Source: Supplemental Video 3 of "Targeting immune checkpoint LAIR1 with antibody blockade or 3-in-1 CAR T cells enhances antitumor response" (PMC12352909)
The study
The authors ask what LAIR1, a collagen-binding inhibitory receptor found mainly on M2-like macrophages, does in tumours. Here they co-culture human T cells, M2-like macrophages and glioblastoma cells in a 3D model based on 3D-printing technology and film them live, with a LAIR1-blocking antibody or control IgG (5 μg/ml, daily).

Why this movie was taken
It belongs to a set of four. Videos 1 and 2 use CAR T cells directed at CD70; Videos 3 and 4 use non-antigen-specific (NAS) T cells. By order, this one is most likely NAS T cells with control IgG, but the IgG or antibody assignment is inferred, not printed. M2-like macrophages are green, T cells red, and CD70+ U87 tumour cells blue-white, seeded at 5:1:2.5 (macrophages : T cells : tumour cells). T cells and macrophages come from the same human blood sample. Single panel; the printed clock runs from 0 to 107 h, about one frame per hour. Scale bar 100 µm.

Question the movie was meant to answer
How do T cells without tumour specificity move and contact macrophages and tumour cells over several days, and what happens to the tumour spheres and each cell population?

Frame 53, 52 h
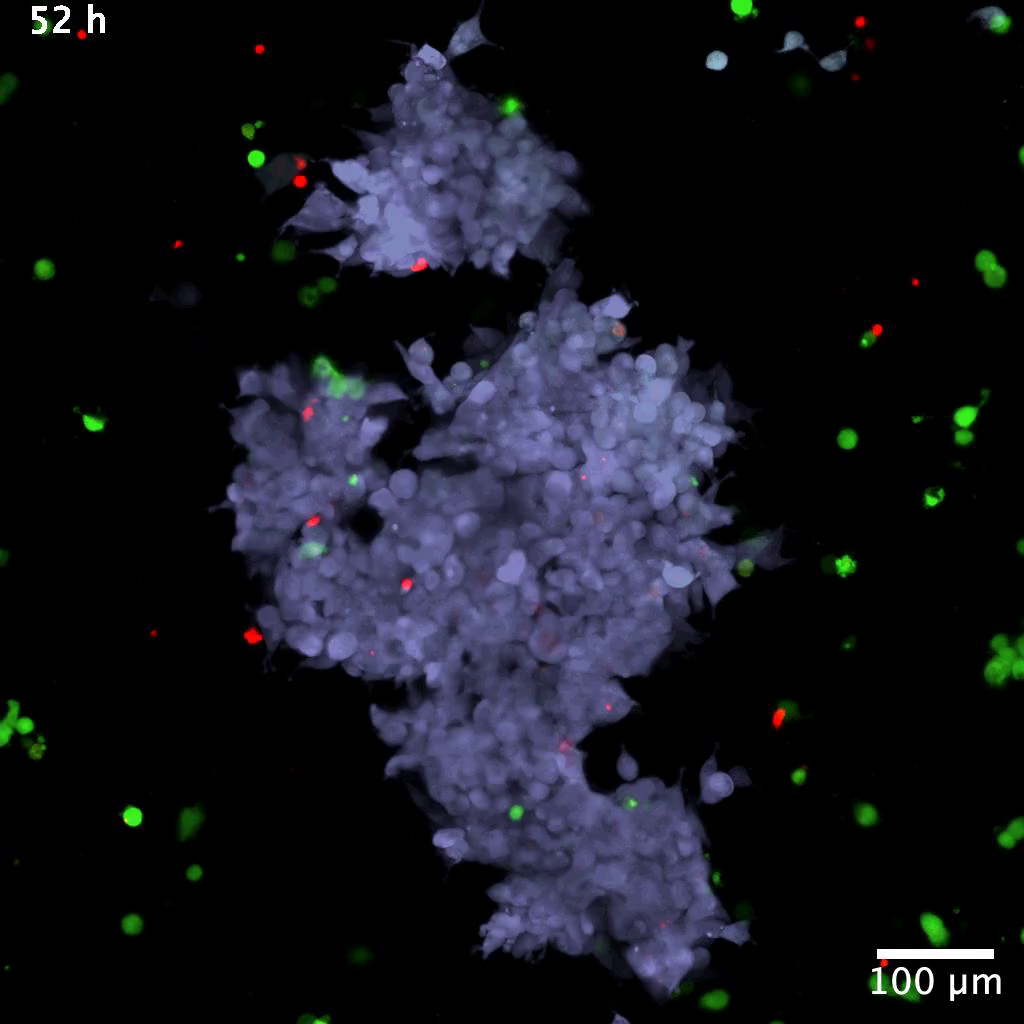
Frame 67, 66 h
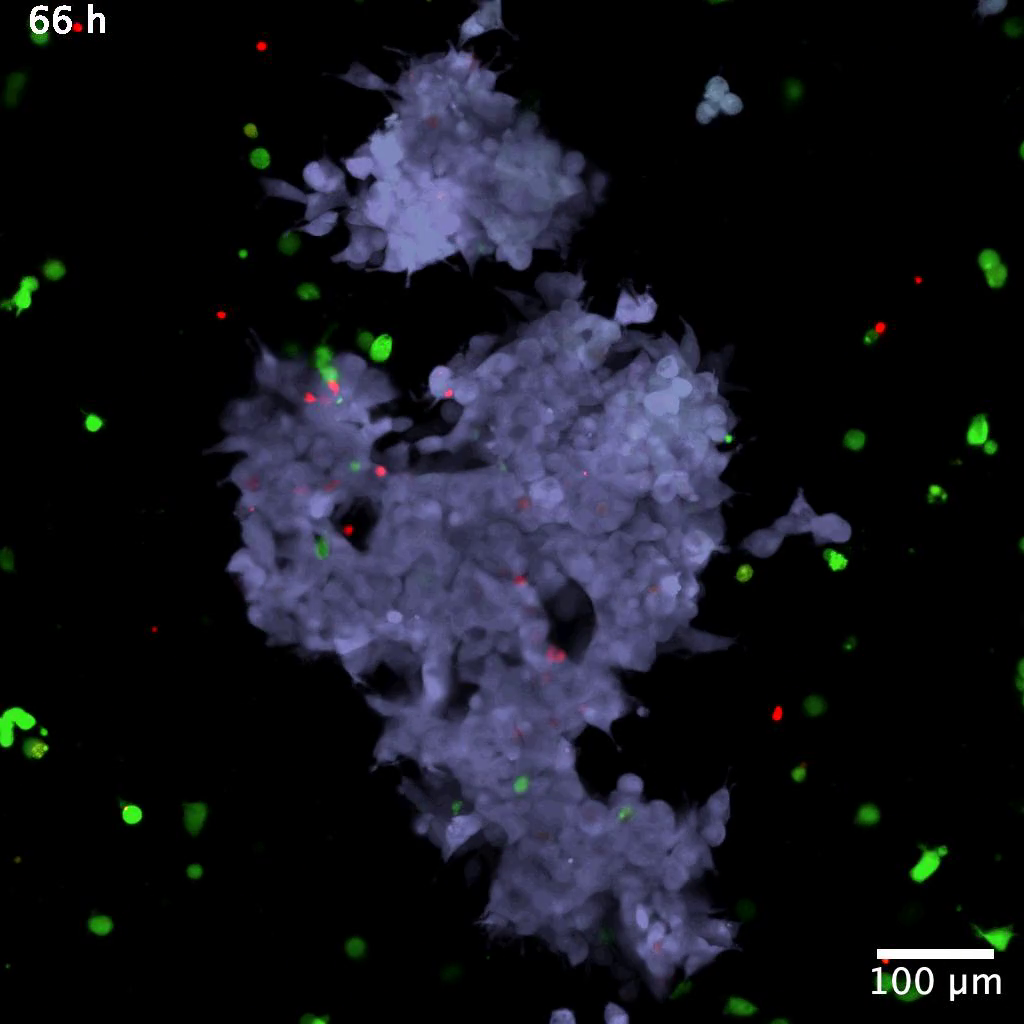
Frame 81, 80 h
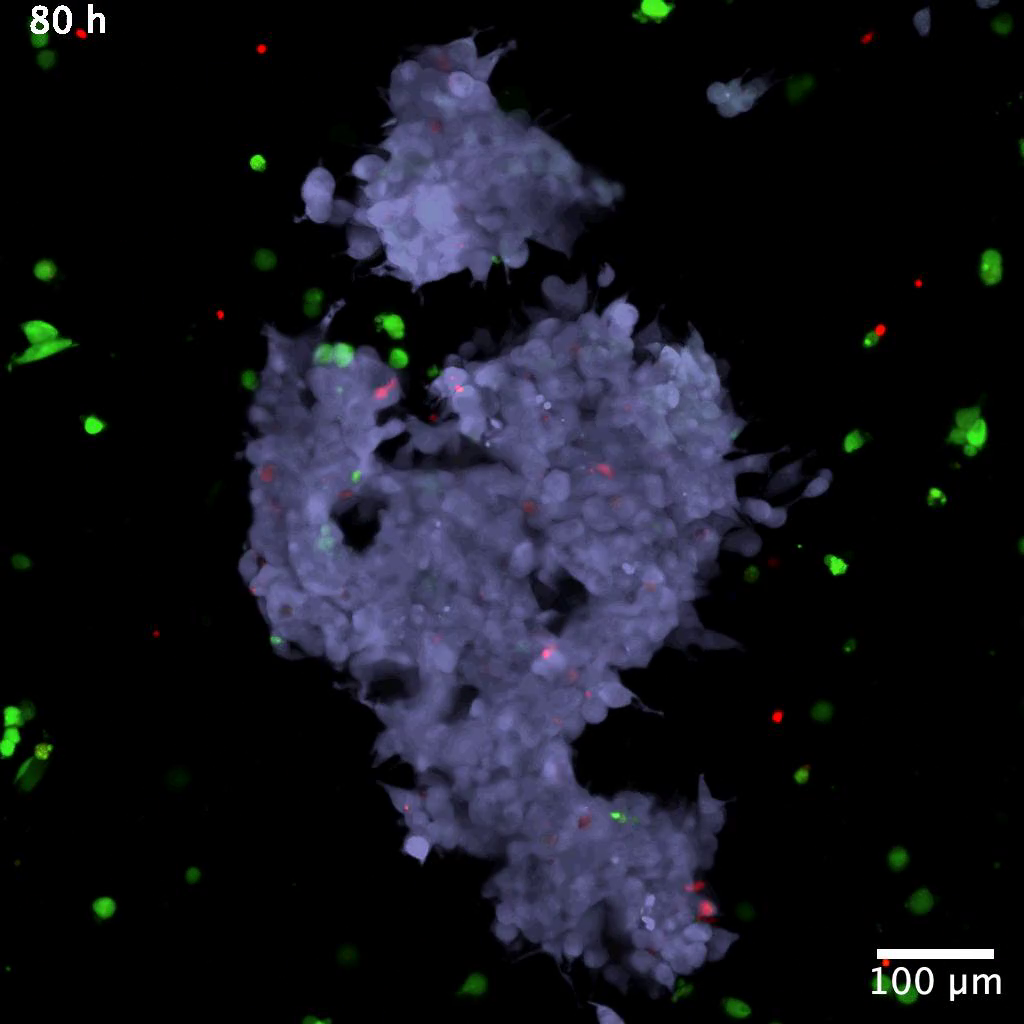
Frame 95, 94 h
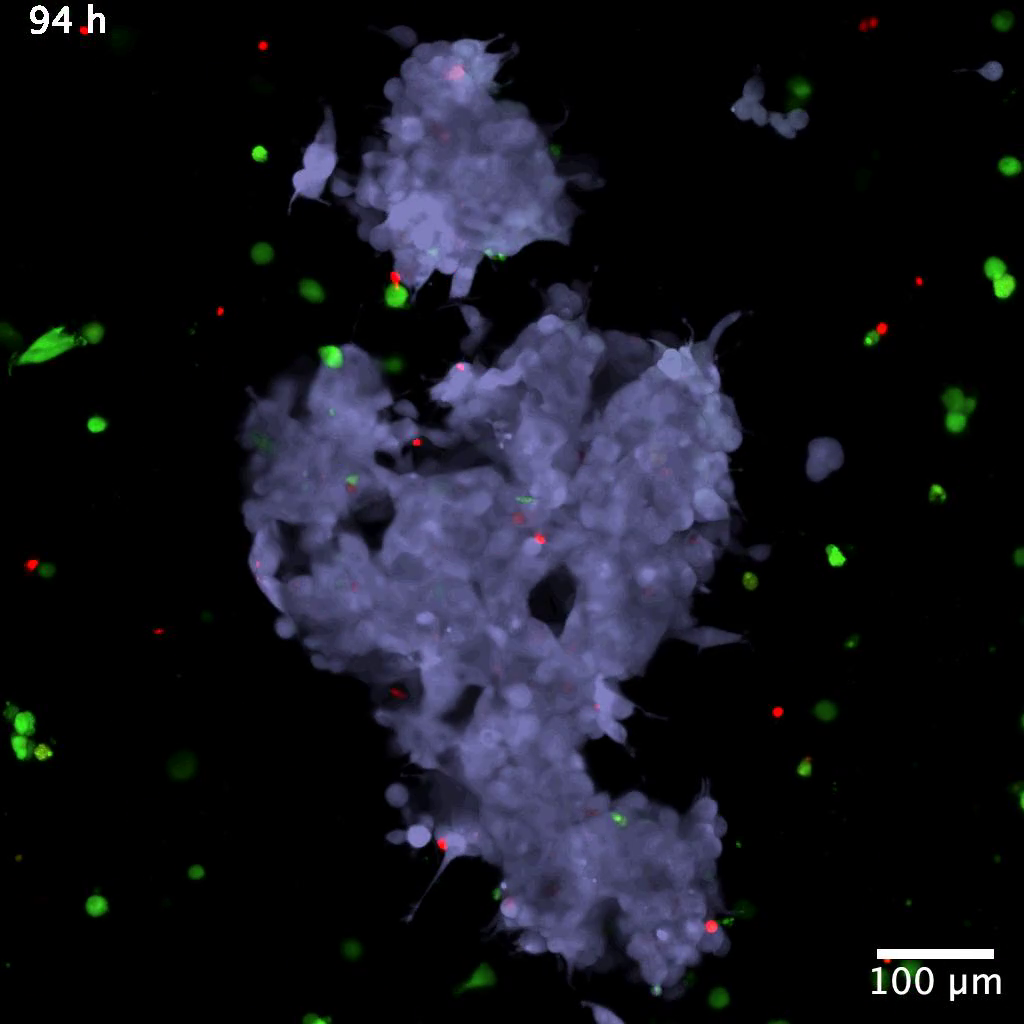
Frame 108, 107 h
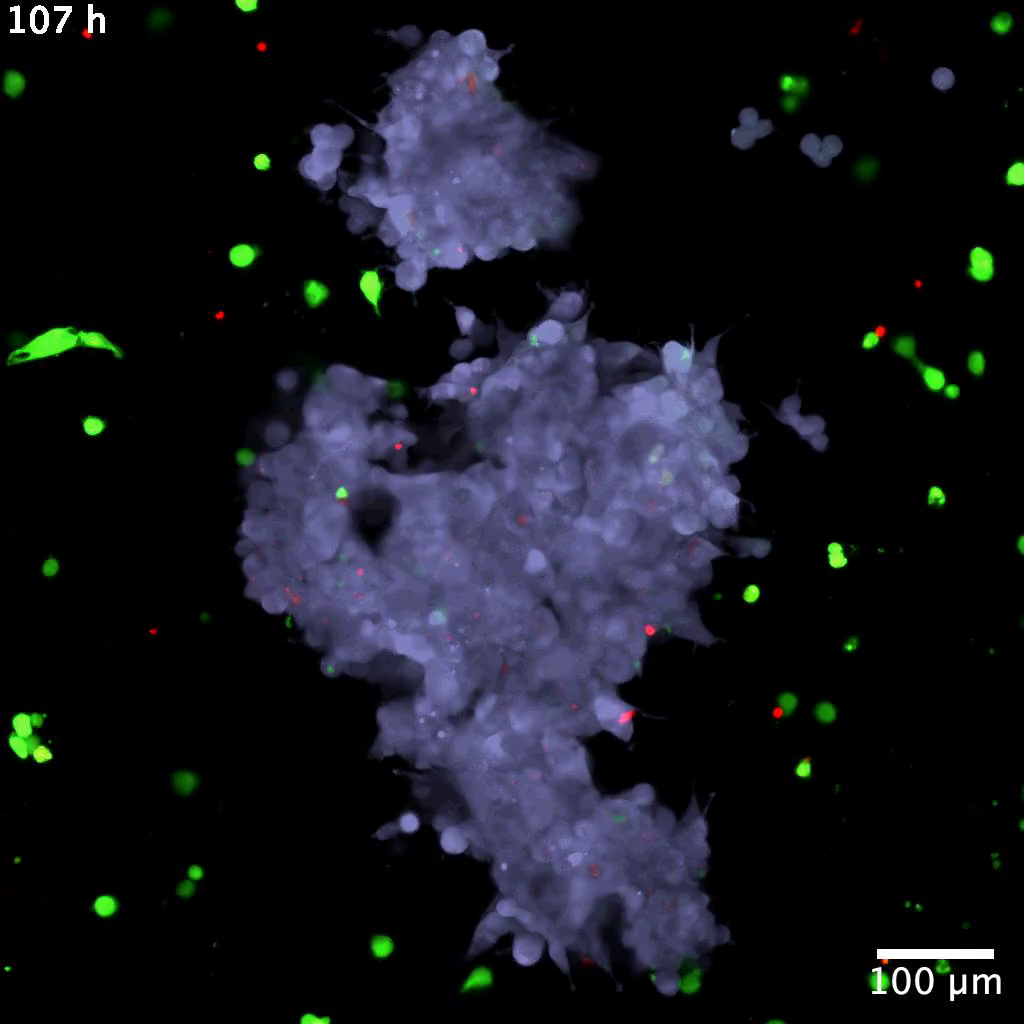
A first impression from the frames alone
One compact T-cell-label body rides on or in a living U87 cell for about 50 h. Seen: a small T-cell-label spot sits on the same edge U87 cell at 57-58 h and is at the same tip in every sampled frame to 107 h, following the tissue as it deforms. The tumour cell keeps its label; it looks rough near 80 h and smoother later. Known: T cells scanning without antigen normally detach, and cytotoxic contacts usually resolve much sooner. Inference: this may not be a live contact. The U87 cell may have engulfed a T cell or its corpse, or the T cell died while attached. If so, some long contacts in this movie are tumour cells taking up T cells rather than T cells attacking tumour.

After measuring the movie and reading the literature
Small T-cell remnant stuck in tumour two days
One small, round, barely moving body carrying the T-cell dye lodges at a tumour edge and stays there for at least 54 hours; it may be a dead, shrunken or resting T cell trapped between tumour cells, and this flattened video cannot tell whether a tumour cell has swallowed it.

Two things cannot be tested with this file: whether the body is inside a tumour cell, and whether it is alive. The movie is a flattened 150 µm stack without membrane or death markers.

What is seen is firm. One T-dyed body arrives at the cleft edge at 53 h, moving, and is present in 55 of 55 frames to 107 h. It is one object: no gaps and no second red object nearby, and no random tumour site among 2,962 is comparably occupied. It is 6 µm across, against 11 µm for early T cells but 6.4 µm for late ones, so its small size is not special at that age.

It is confined: displacement levels off at about 16 px, 14 µm, after 12 h. Its overall movement falls in the range of other embedded bodies, but once tissue flow is removed it still moves more than three of four of them. With the brief change of shape at frame 97, that keeps a live, arrested T cell in play.

The first reader placed it on one U87 cell throughout. It does not stay so neatly: it passes from one cell to a junction, to the outer margin and back, and in 14 of 55 frames the tumour ring around it is open. This leans against enclosure without excluding it. Long persistence is no proof either, because immobile T-label bodies lie off the tumour for 50-90 h with no host.

My preferred account is a dead or shrunken T cell wedged between tumour cells (0.45), then a live arrested cell (0.27), then engulfment (0.22). Engulfment of T cells or pieces by tumour cells is known; in the nearest survey U87 scored negative or equivocal with T-cell lines.

Retention recurs in Video 4: two of two tracks checked hourly hold a body for about 49 and 59 h, one after a tracker swap. It is therefore not special to this condition. By the printed legend this movie is NAS T + aLAIR1, which counts and overlap support.

The paper passages and figures examined do not mention such bodies, but its overlap score would count them. A by-product matters more: from frames 1-24 to 73-108, T-label area on the tumour fell from 1,164 to 749 px in Video 3 while area off it fell from 10,378 to 1,149, so the percentage on tumour rose from 10 to 40 without more label on the tumour. Video 4 went from 18 to 81% with on-tumour area 938 and 866. Those are two movies, my thresholds, and dye dimming may contribute.

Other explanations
1. Live but arrested T cell (about 0.27). For: moving on arrival, residual motion above 3 of 4 controls, shape change at frame 97. Against: confined to about 14 µm for 24 h, no departure.
2. Engulfed T cell, corpse or large fragment in U87 (about 0.22). For: full tumour ring in 41 of 55 frames; tumour cells taking in T cells or pieces is published. Against: outer margin in 14 of 55 frames, changing neighbours, and in the published survey U87 scored '−' with CCRF and '±' with MOLT-4 T-cell lines. A projection through 150 µm cannot separate inside from above or below, so a full ring is weak evidence.
3. Relay of different T cells (under 0.03): no gaps, no second object.
4. Optical or splice artefact (about 0.02): it arrives, moves with tissue, and the only large frame jump is at 16-17.

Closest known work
Nearest opened: PMC3610684 (passages), a survey of immune cells entering tumour lines after about 4 h. It includes U87: '++' for NK92MI, '−' for CCRF, '±' for MOLT-4. Same: U87 with human immune cells. Differs: cell lines, fixed short co-cultures, enclosure scored.
PMC11967428 (opened, passages): breast cancer cells take in spherical T-cell-derived bodies smaller than a T cell, within 16 h.
PMC7057271 (opened, passages): hepatocytes hold CellTracker-dyed CD4 T cells over 22 h, with sections proving enclosure.
PMC8534218 (opened, passages): review; melanoma cells eat T cells.
PMC3824662 (opened, passages): killer cells die inside tumour cells.
PMC12604482 (search abstract only): prolonged CD8 contacts in melanoma pockets.
Left as new: only the duration, 54 h or more for primary non-specific T-cell label at a U87 sphere; enclosure is not shown.

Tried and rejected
Phase correlation failed to run; optical flow replaced it. My first reading, that the body moves no more than embedded bodies, had to be weakened: its flow-corrected motion exceeds 3 of 4 controls. The green controls are macrophage-label bodies that may themselves move. 'Long tracks' vary with the area cutoff, and one Video 4 track contained a swap. Long tracks are rare: 2 of 329 on-tumour tracks in Video 3 and 6 of 234 in Video 4 last 20 h (starts up to frame 88), though the strict 12-px linker breaks tracks of moving cells, so these are not fractions of cells. A vacuole-like dark ring could not be tested in a rendered projection.

